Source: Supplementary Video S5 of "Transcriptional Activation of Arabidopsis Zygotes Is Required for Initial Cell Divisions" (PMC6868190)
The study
The authors culture isolated Arabidopsis thaliana seeds, taken from self-pollinated siliques soon after fertilization, with or without inhibitors of transcription. They film the zygote or early embryo inside the seed to test whether active transcription matters for early development.

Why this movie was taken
It is the solvent control for the inhibitor experiments. The seed is in N5T medium (Nitsch medium with 5% trehalose) with 0.5% DMSO and no inhibitor. The line carries two reporters driven by the embryo-specific WOX2 promoter: H2B-GFP, which labels nuclei (green), and tdTomato-RCI2b, which labels the plasma membrane (red). Single panel, spinning-disc confocal; each frame is a maximum projection of 10 planes 1 µm apart. Contrast and brightness were adjusted for each channel after projection, so intensities should be compared with care. The printed clock is hours:minutes after incubation, from 01:00 to 20:00; 20 frames, so about 1 h apart. Scale bar 50 µm.

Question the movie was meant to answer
In medium with solvent alone, what do the labelled zygote or embryo and its nuclei do over the recording, and when?

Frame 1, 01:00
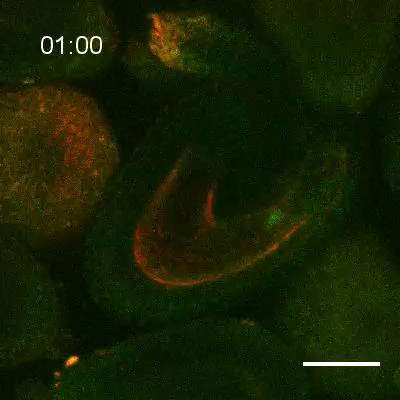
An Arabidopsis seed begins with double fertilization: the fertilized egg becomes the zygote, anchored at the micropylar end of the embryo sac, while the fertilized central cell becomes endosperm, and maternal integuments surround both. In other work, the zygote elongates toward the endosperm, keeps its nucleus near its apical end, and divides asymmetrically into a small apical cell, which founds most of the embryo, and a longer basal cell, which forms the suspensor. WOX2 transcription starts early in this lineage, so H2B-GFP should mark its chromatin and tdTomato-RCI2b its plasma membrane. Inhibitor-treated seeds will test whether these steps need new transcription; this seed, in solvent alone, shows whether culture and DMSO permit them.

At 01:00 the seed appears to be at the zygote stage. A single weak H2B-GFP nucleus lies in one arm of the curved embryo sac, probably the micropylar arm, and no second labelled nucleus or dividing wall is visible. The zygote's own membrane is not clearly resolved. The membrane-channel signal instead follows the sac boundary, perhaps from reporter in the central cell-derived endosperm or from autofluorescence. The neighbouring body glows diffusely in both channels without discrete nuclei, which suggests autofluorescent tissue rather than another embryo.

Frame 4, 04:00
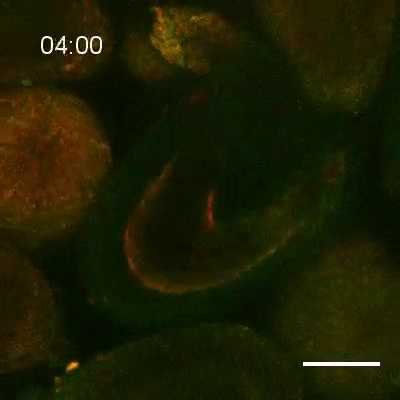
The seed is growing in culture: the fertilized central cell, now probably early endosperm, enlarges with the surrounding integuments, as turgor would drive. The outer wall of the embryo sac's bend moves outward by roughly 6–7 µm while its inner fold stays nearly fixed, and the neighbouring seed is displaced. Solvent alone therefore allows early seed expansion.

The single H2B-GFP nucleus dims by 02:00, holds to 03:00, and is no longer above background by 04:00, with no daughter nuclei seen. It lies about 60 µm from the presumed micropylar tip, where an elongated zygote would hold its nucleus near its apical end, and it is the only labelled nucleus in the sac; an endosperm nucleus is possible but less likely. The fading could be inherited H2B-GFP being lost, bleaching, or the nucleus leaving the imaged depth, and the frames cannot choose between these. The sac-lining membrane signal fades too. A faint membrane-channel patch appears near the micropylar tip, probably the base of the zygote, but no nucleus is resolved there.

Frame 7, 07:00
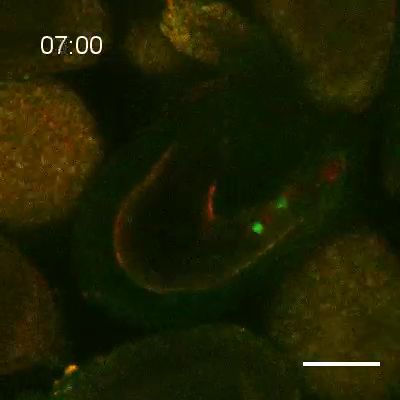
The zygote has probably divided, giving an apical cell that faces the endosperm and a basal cell toward the micropyle. No nucleus stands out from background at 04:00 or 05:00; two H2B-GFP nuclei are then visible at 06:00, about 20 µm apart along the micropylar arm, and at 07:00 they are brighter and about 22 µm apart. They lie on either side of the place where the single nucleus was last seen at 03:00, as expected if it belonged to the zygote. Membrane reporter also strengthens between them and back toward the tip, as expected for one long cell file, although no complete cross-wall is resolved.

Mitosis itself was not captured. It fell between the last view of one nucleus at 03:00 and the first view of two at 06:00, though nuclei returning into the imaged depth, or an endosperm pair, remain possible.

The rising signal suggests new WOX2-driven reporter synthesis. The nucleus farther from the micropyle is nearly twice as bright, matching the apical WOX2 bias known from other work (PMC5890105), with the caveat of depth and adjusted contrast. The sac's bend also bulges about 7 µm further, so seed growth continues in solvent.

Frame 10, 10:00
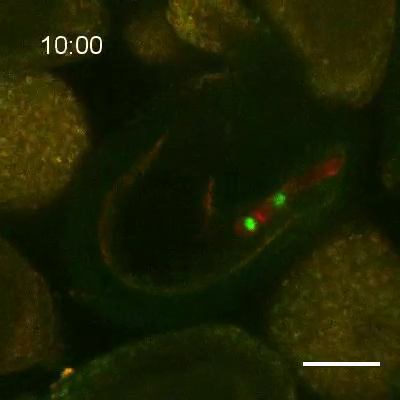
The zygote's division is now clear: a two-celled embryo is building up both WOX2-driven reporters. tdTomato-RCI2b outlines one file about 85 µm long from micropyle to rounded tip, with both H2B-GFP nuclei inside, so the endosperm-pair alternative can be set aside. A bright membrane patch between the nuclei probably marks the new cross-wall. It would separate an apical cell of roughly 19 µm from a basal cell of about 66 µm, so the wall sits about 22% of the way from the apical tip, close to the 20.5% measured in other Arabidopsis zygotes (PMC10739889).

Both nuclei roughly double their H2B-GFP signal between 07:00 and 10:00, while neighbouring seeds brighten by only about a tenth and the sac lining dims. That favours new synthesis in both cells over a general contrast change, though reporter maturation or movement into the imaged depth could contribute. The apical nucleus stays brighter by the same factor, so the basal cell has not switched the reporter off.

No further mitosis occurs; both cells are probably in interphase. The nuclei separate by only about 3 µm, while the sac's bend bulges another 10 µm or so, so seed expansion outpaces the spreading of the embryo's nuclei.

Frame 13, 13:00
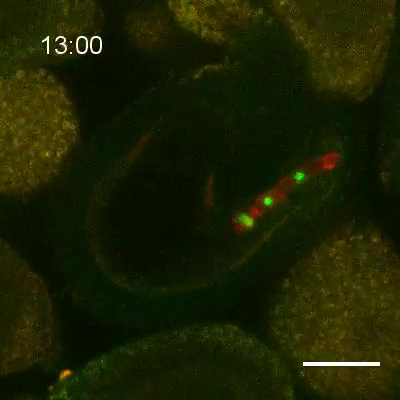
The basal cell has divided transversely, extending the future suspensor while the embryo stays one narrow file. By 11:00 its single H2B-GFP nucleus had become two compact chromatin masses only about 6 µm apart along the file, consistent with anaphase or telophase. The daughters were about 19 µm apart by 12:00 and 26 µm by 13:00. The upper one settles about 10 µm from the apical–basal wall, while the lower moves on toward the micropyle, probably by cytoskeletal positioning after mitosis. Membrane reporter now gathers between them, probably at a new cross-wall.

The apical chromatin became lobed by 11:00 and then widened across the file, from about 5.6 µm at 10:00 to 6.7 µm at 13:00. This fits two daughter nuclei side by side, as in the longitudinal apical division known from other work, but the projection cannot exclude one misshapen nucleus. Its peak H2B-GFP falls by about a quarter between 12:00 and 13:00, so each basal-lineage nucleus is now brighter than it: the apical bias of the two-celled stage has gone. Sharing chromatin between two nuclei, a shift in depth or lower reporter in the apical cell could each explain this.

The file stays about 85 µm long, so its cells are partitioning existing volume. The sac's bend expands another 5–6 µm, so solvent alone permits both cell cycling and seed growth.

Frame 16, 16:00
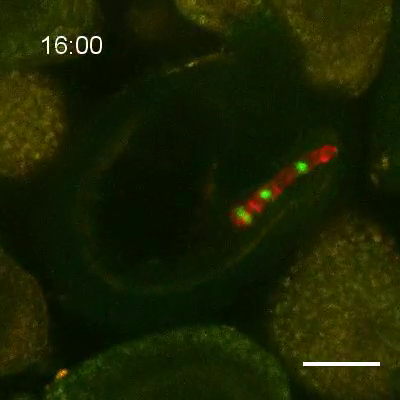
The embryo is between rounds of division, consolidating its new cells. No new mitosis appears in the basal lineage, whose two H2B-GFP nuclei stay round. The lower nucleus remains mobile: it draws back to about 22 µm from its sister at 14:00, then moves toward the micropyle and holds near 30 µm at 15:00–16:00, while the upper nucleus keeps its distance from the apical–basal wall. Cytoskeletal positioning in a long, probably vacuolated cell could explain the reversal.

tdTomato-RCI2b persists as a patch just below the upper nucleus and does not follow the lower nucleus as it moves, supporting a cross-wall there. The basal cell's division then looks unequal, with an upper cell about 17 µm long and a lower one about 47 µm.

The apical chromatin keeps widening across the file, to about 7.4 µm at 16:00, and now shows two lobes with a faint seam. This strengthens the case for two daughter nuclei from a longitudinal division, though no wall is resolved between them. Its signal stays level, with both basal-lineage nuclei brighter.

The file stays near 84 µm, while the sac's bend expands about 7 µm.

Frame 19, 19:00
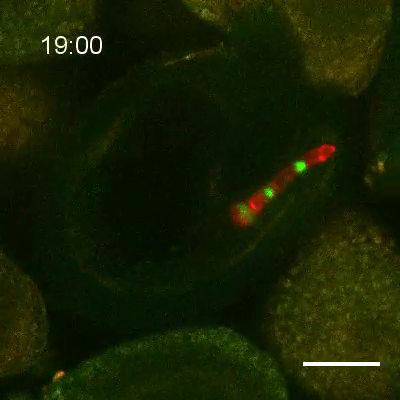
The embryo remains between divisions. No new mitosis appears, both H2B-GFP nuclei of the basal lineage stay compact, and the file stays about 83 µm long. The lower nucleus shuttles again: it is drawn up to about 22 µm from its sister by 17:00, then returns toward the micropyle to about 27 µm by 19:00. Its distance from the apical–basal wall changes too, so the lower nucleus itself travels; the upper one also drifts about 3–4 µm away from that wall. This second reversal favours active cytoskeletal positioning or vacuole movement within a long cell, rather than settling after mitosis.

The apical chromatin, already dimmer than the basal nuclei, loses about another quarter of its signal between 16:00 and 19:00. It keeps two lobes, one now fainter than the other, so two daughter nuclei lying at slightly different depths is a good reading. Membrane reporter over the same cell holds its level, so the whole apical end has not simply left the imaged depth; looser chromatin or less H2B-GFP could add to the fall. No wall between the lobes is resolved, so the longitudinal division stays unconfirmed.

The apical–basal wall stays bright. The patch below the upper nucleus dims but keeps its place about 19 µm further down the file while nuclei move on either side, which supports a cross-wall there. The sac's bend still expands about 7 µm, and the adjacent seed is displaced outward.

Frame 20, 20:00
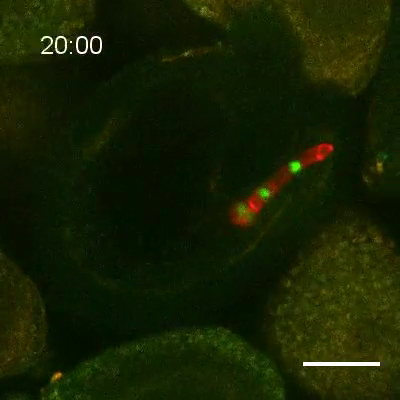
The embryo ends the recording between divisions, with no new mitosis. The two basal-lineage H2B-GFP nuclei stay compact and about 26 µm apart, but both sit roughly 3 µm nearer the apical cell, while the apical–basal wall and the file of a little over 80 µm barely move. A shared shift hints at cytoplasmic or vacuolar movement, or slight tilting of the file, though it is too small to be sure.

The apical chromatin stays dim and unchanged from 19:00, with its two unequal lobes still discernible across the file. That continues to favour two daughter nuclei after a longitudinal division, still without a resolved wall. At the micropylar end, tdTomato-RCI2b outlines a small oval; with no nucleus inside, it is probably the basal cell's narrow anchored end, not a new cell.

The sac grows only about 3 µm. In solvent alone, then, the zygote divided by about 06:00 and the basal cell by about 11:00, with reporter building up.

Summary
In Arabidopsis, the zygote polarizes and divides unequally into an apical cell, which founds most of the embryo, and a basal cell, which forms the suspensor, while the endosperm and integuments enlarge around them. At 01:00 this seed holds one weak H2B-GFP nucleus, probably the zygote's, which is lost from view at 04:00–05:00. Two nuclei appear by 06:00, and by 10:00 tdTomato-RCI2b outlines a file of one short apical and one long basal cell. Around 11:00 the basal nucleus becomes two compact masses that separate to about 26 µm by 13:00, and a membrane patch then holds its place between them, indicating a transverse division. The apical chromatin becomes lobed at the same time and widens across the file from about 5.6 to 7.4 µm by 16:00, suggesting a longitudinal division, but no wall is resolved. From 13:00 to 20:00 no further mitosis is seen. Both reporters build up in the embryo, probably through new WOX2-driven synthesis. The apical chromatin loses its early brightness lead by 13:00 and dims again after 16:00, although membrane reporter over that cell holds. The file stays about 83–85 µm long while the embryo sac keeps expanding.

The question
In solvent alone, the embryo develops. The zygote has divided asymmetrically by 06:00, and the basal cell divides transversely around 11:00, leaving at least three nuclei in one file; the apical cell has probably divided too. The movie answers this partly. The shift from one nucleus (01:00) to two (07:00) and three or more (13:00, 16:00, 20:00) is clear, as are the cell file and the rising reporters. The first mitosis was not caught, because no nucleus was resolved at 04:00–05:00, and the apical division is unconfirmed. This is one seed, and it cannot by itself show whether transcription is required. Among the paper's companion recordings, single seeds in triptolide (Video S6) and in α-amanitin (Video S7) keep one nucleus to 27:00 and 22:00, but another α-amanitin seed (Video S8) reaches two. The nucleus in Video S7 also brightens, so a rising reporter alone is not proof of new transcription.

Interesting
First, the lower basal-lineage nucleus shuttles after division: its distance from its sister goes from about 26 to 22, 30, 22 and 27 µm between 13:00 and 20:00. The embryo in medium without DMSO (Video S3) does the same, between about 20 and 37 µm within 3 h, so solvent is not needed for it. This could be cytoskeletal positioning or vacuole movement. I am fairly sure of the movement, less of the cause; actin and tonoplast markers, with actin or microtubule drugs, would test it.

Second, the embryo divides without lengthening while the sac's bend expands by tens of micrometres, so growth of embryo and seed seem uncoupled. I am fairly confident in projection, but widening or tilt could hide growth; volumetric segmentation in cultured and intact seeds would tell.

Third, apical chromatin becomes lobed as the basal nucleus divides, near 11:00, at least 5 h after the first division, which fell between 03:00 and 06:00. The sister cells may cycle nearly together. I am unsure; deeper stacks every 10 minutes with a cell-cycle reporter would test it.

